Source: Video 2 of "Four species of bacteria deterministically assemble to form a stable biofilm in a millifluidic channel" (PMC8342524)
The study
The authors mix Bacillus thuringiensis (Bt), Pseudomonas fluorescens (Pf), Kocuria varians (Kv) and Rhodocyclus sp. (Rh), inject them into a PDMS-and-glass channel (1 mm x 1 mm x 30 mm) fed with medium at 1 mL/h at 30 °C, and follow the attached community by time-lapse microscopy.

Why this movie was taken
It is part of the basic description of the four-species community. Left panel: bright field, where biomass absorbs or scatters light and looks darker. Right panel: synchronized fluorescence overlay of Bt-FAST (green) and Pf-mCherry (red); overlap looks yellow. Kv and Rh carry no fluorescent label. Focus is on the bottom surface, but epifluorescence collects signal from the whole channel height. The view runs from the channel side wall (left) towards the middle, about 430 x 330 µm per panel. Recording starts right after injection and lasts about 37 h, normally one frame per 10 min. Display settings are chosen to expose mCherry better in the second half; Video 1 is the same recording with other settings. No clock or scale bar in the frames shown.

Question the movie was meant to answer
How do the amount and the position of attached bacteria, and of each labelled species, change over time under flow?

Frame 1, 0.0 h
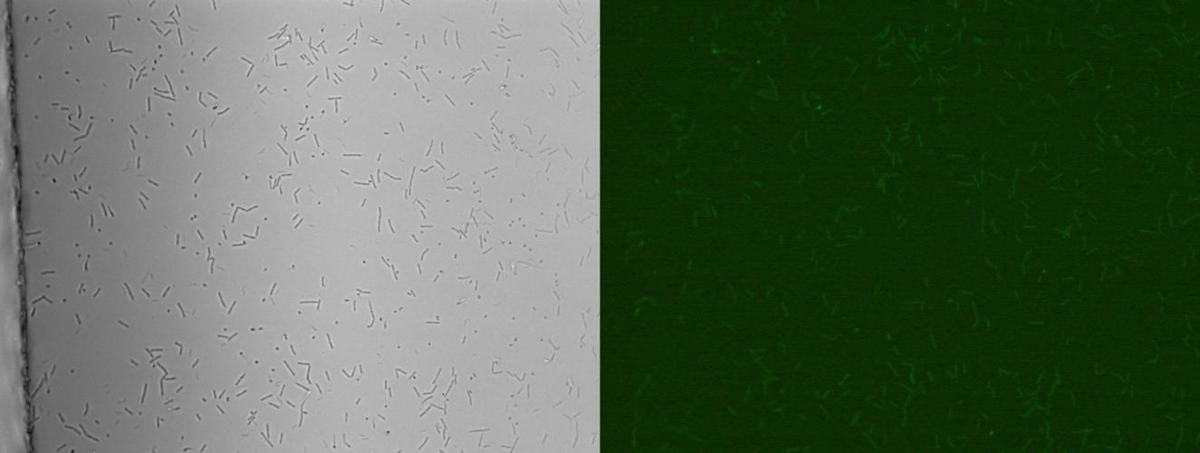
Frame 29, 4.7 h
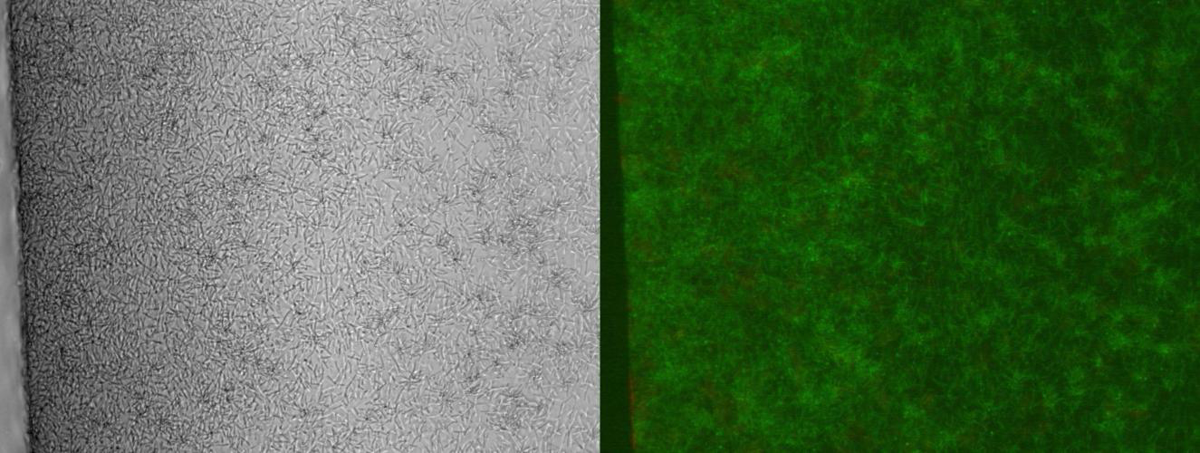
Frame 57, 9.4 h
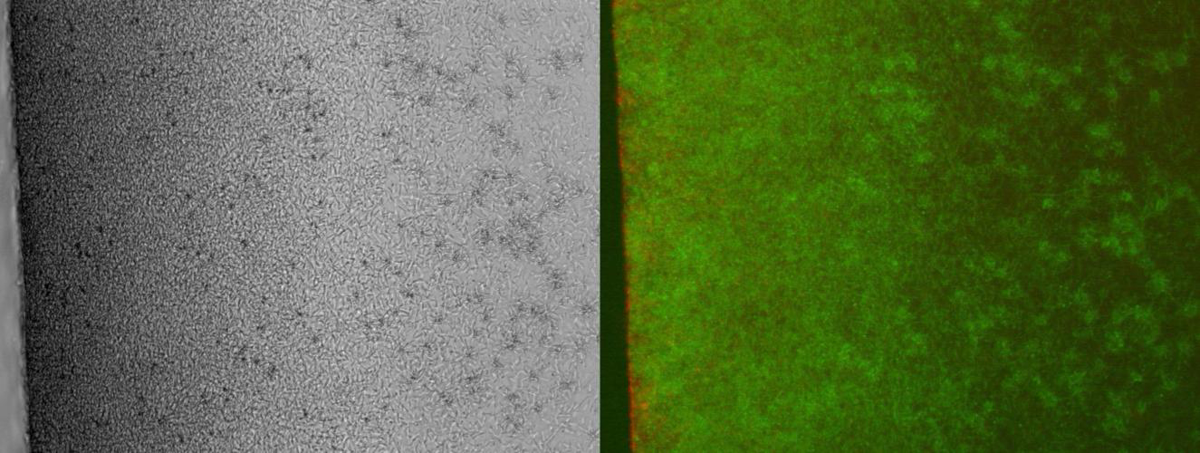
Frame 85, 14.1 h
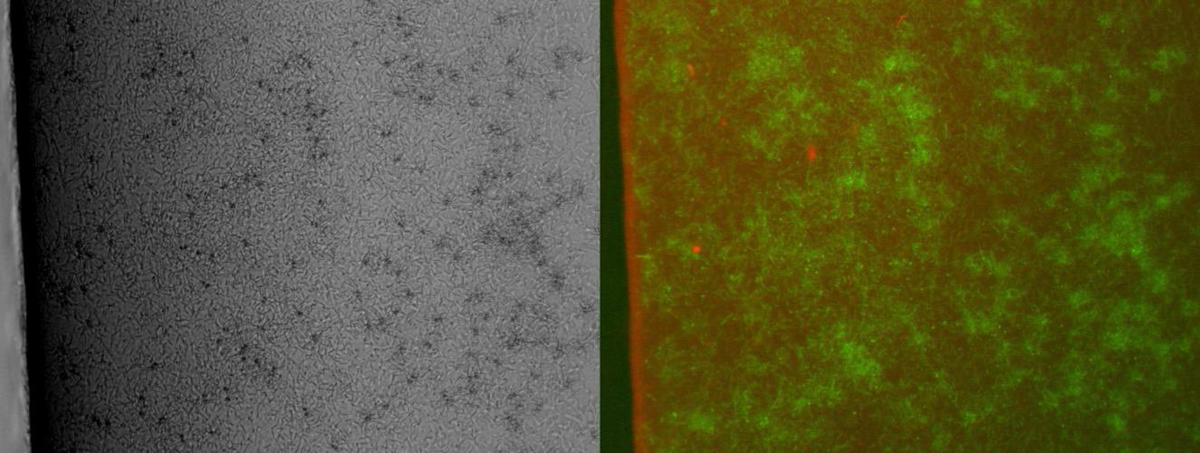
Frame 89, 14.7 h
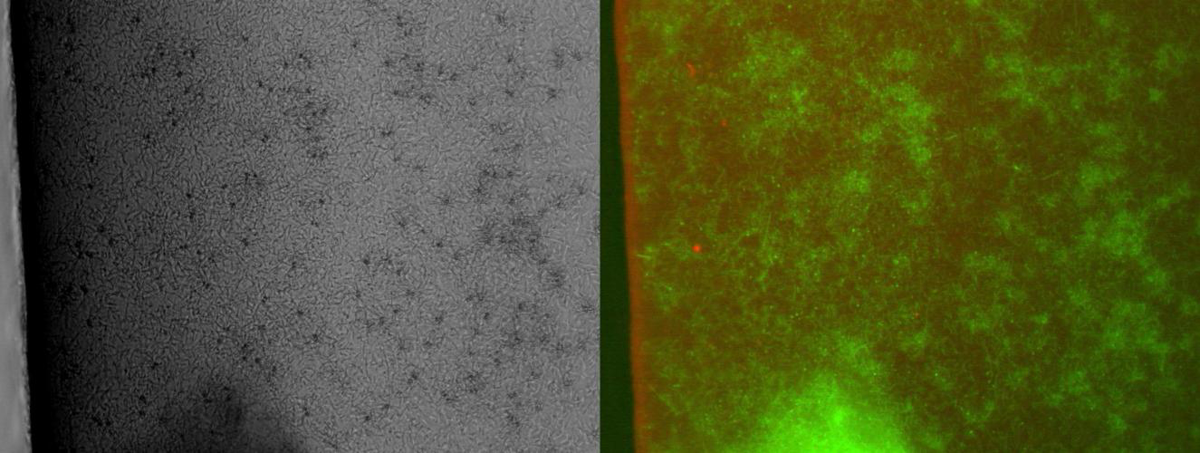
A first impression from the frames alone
Unlabelled founders persist 37 h as anchors yet stay small. Seen: light-absorbing dots present at the start or surrounded by Bt rods by about 2.2 h mark the same sites to the end, through several overhead passages, and never become large packets. Known from the same study: Bt asters form around Kv clusters, and Kv alone makes large packets. Inference: Kv supplies a durable foothold but its growth is held back, by starvation under the Bt coat, an antibiotic-like product (as thiocillin from the relative B. cereus does, PMC8650569), or loss of daughters to shear. An anchor whose partner both uses and limits it would be an unusual relationship. Kv identity is not proven here.

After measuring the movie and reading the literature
Pinned Kocuria anchors stay small in mixed biofilm
Most of the dark spots in this mixed biofilm sit where a round cell stuck to the glass in the first half hour, stay there for about 37 hours and never become large packets, as the paper already reports for Kocuria, which Pseudomonas also holds back without touching it.

The observation holds for most cores, with losses, and the paper already reports it.

First, what went against it. No movie carries a Kv label, so species is inferred. Of 167 round dots present in the first half hour, 87 lie at a core at 14 h and 65 at 36.5 h, where chance gives about 15. The rest were lost or became too faint to detect. Thirty-two dots are as green as Bt rods. Only 37 of 95 cores were detected at every sampled time. My first size measure failed a positive control and was dropped.

What remains is solid. In the transparent part of the view, 67 of the 95 cores seen at 14 h are found again at 36.5 h, and 78 of 95 lie on an early dot; 57 have the whole chain. Chance is about 9-12%, and early rods mark only 4-6% of cores. The pattern dips under a passing mass and returns. Rods gather around existing dots.

For size I pasted Kv-alone packets into this movie's own background. They read 2.0 µm outer half-radius at 0.5 h, 3.2 at 7 h and about 6 at 12-14 h. Mixed-biofilm cores, Bt coat included, stay between 2.2 and 2.8 µm from 5 to 36.5 h. Their dark centre does fill in slightly. Upward growth is not excluded. This is one recording against one Kv-alone recording.

The interpretation is half right. Anchor and restraint are stated by the authors, pictured in Fig 7e and Supp Fig 2, mapped in Supp Fig 4 and plotted in Fig 8c. The unusual part, that Bt restrains its own anchor, is weakened by Supp Fig 7: Pf alone also holds Kv at a few cells without specific contact. The authors favour an environmental effect and leave steric hindrance open. Shear loss fits poorly, since the size gap is visible by 7 h, before Kv packets burst.

Thiocillin could still add to it. B. cereus uses it against this same Kv strain (PMC8650569), but the genes vary between strains and I found no evidence for Bt 407.

Seen: position, origin, limited outer size. Untested: species, cause, who benefits. New beyond the paper: only the counts and the 7 h divergence. Outcome: confirmed, already in the source paper, low interest.

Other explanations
The deciding tests (Bt mutants, labelled Kv, inert beads, FISH) cannot be run on these movies.

1. Starvation or crowding only under the Bt coat. For: rods enclose the cores. Against: similar arrest in Pf-Kv without specific contact. As sole cause about 10%.

2. Thiocillin-like Bt product. For: B. cereus ATCC14579 inhibits the same Kv CCL56 through thiocillin, mostly cell-associated. Against: Pf alone suffices here; the gene region varies between strains; no evidence found that Bt 407 makes it. Sole cause about 5%; added contribution about 20%.

3. Shear loss of daughters. For: large clusters burst in Kv alone. Against: that starts near 14-15 h from packets of about 6 µm, while 4S cores are already smaller at 7 h, 2.27 versus 3.18 µm. Individual daughters leaving were not tracked, so about 10%.

4. Cores are Bt or debris. For: 32 of 167 dots are as bright as rods, and 7 of these became cores. Against: 66 of the 87 dots at a 14 h core are dim. As the main explanation about 5%; a minority of cores could be this.

5. Fixed camera pattern or dirt. Against: pattern follows the sample drift. About 1%.

6. Growth upward, unseen in this view. For: integrated darkness rises from 3.2 to 16 by 31.5 h, confounded by Bt above. Not excluded.

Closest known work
Nearest: PMC8342524, the source (opened): same persistence (Fig 7e, Supp Fig 4), same anchor role, same arrest (Fig 8c), with Bt and Pf tested separately. Left as new: only an independent count, and that 4S cores are already smaller than Kv alone by about 7 h in one pair of movies, a detail rather than a finding.

PMC8650569 (opened by passages): same Kv CCL56 with B. cereus ATCC14579 on steel; thiocillin I restricts Kv, a tclE-H mutant loses activity, called amensalism. Differs: other Bacillus strain, no flow channel, and Pf mitigates there while Pf alone inhibits here. No anchor or aster result in the passages read.

PMC11024912 (not opened, search abstract only): Kocuria salsicia raises partner numbers in dairy biofilms.

PMC3988075 (not opened, search abstract only): B. cereus G5 among coaggregating strains.

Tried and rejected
- Half-width of darkness as a size measure: failed its positive control, since pasted large packets read 1.31-1.56 µm. Replaced by the outer half-radius, which does detect them.
- Comparing 4S and Kv alone with different estimators: replaced by the pasted comparison.
- Loose founder set of 297 sites including rods: replaced by 167 round persistent dots with shifted nulls.
- Backward matching alone hides losses; forward survival was added.
- Kv-alone sizes after 14 h: segmentation breaks up, not used.
- Integrated darkness: confounded by Bt above.
- Fluorescence offset up to 4 px: extended to 12, peak at 4.
- Video 3: begins at 30 h.

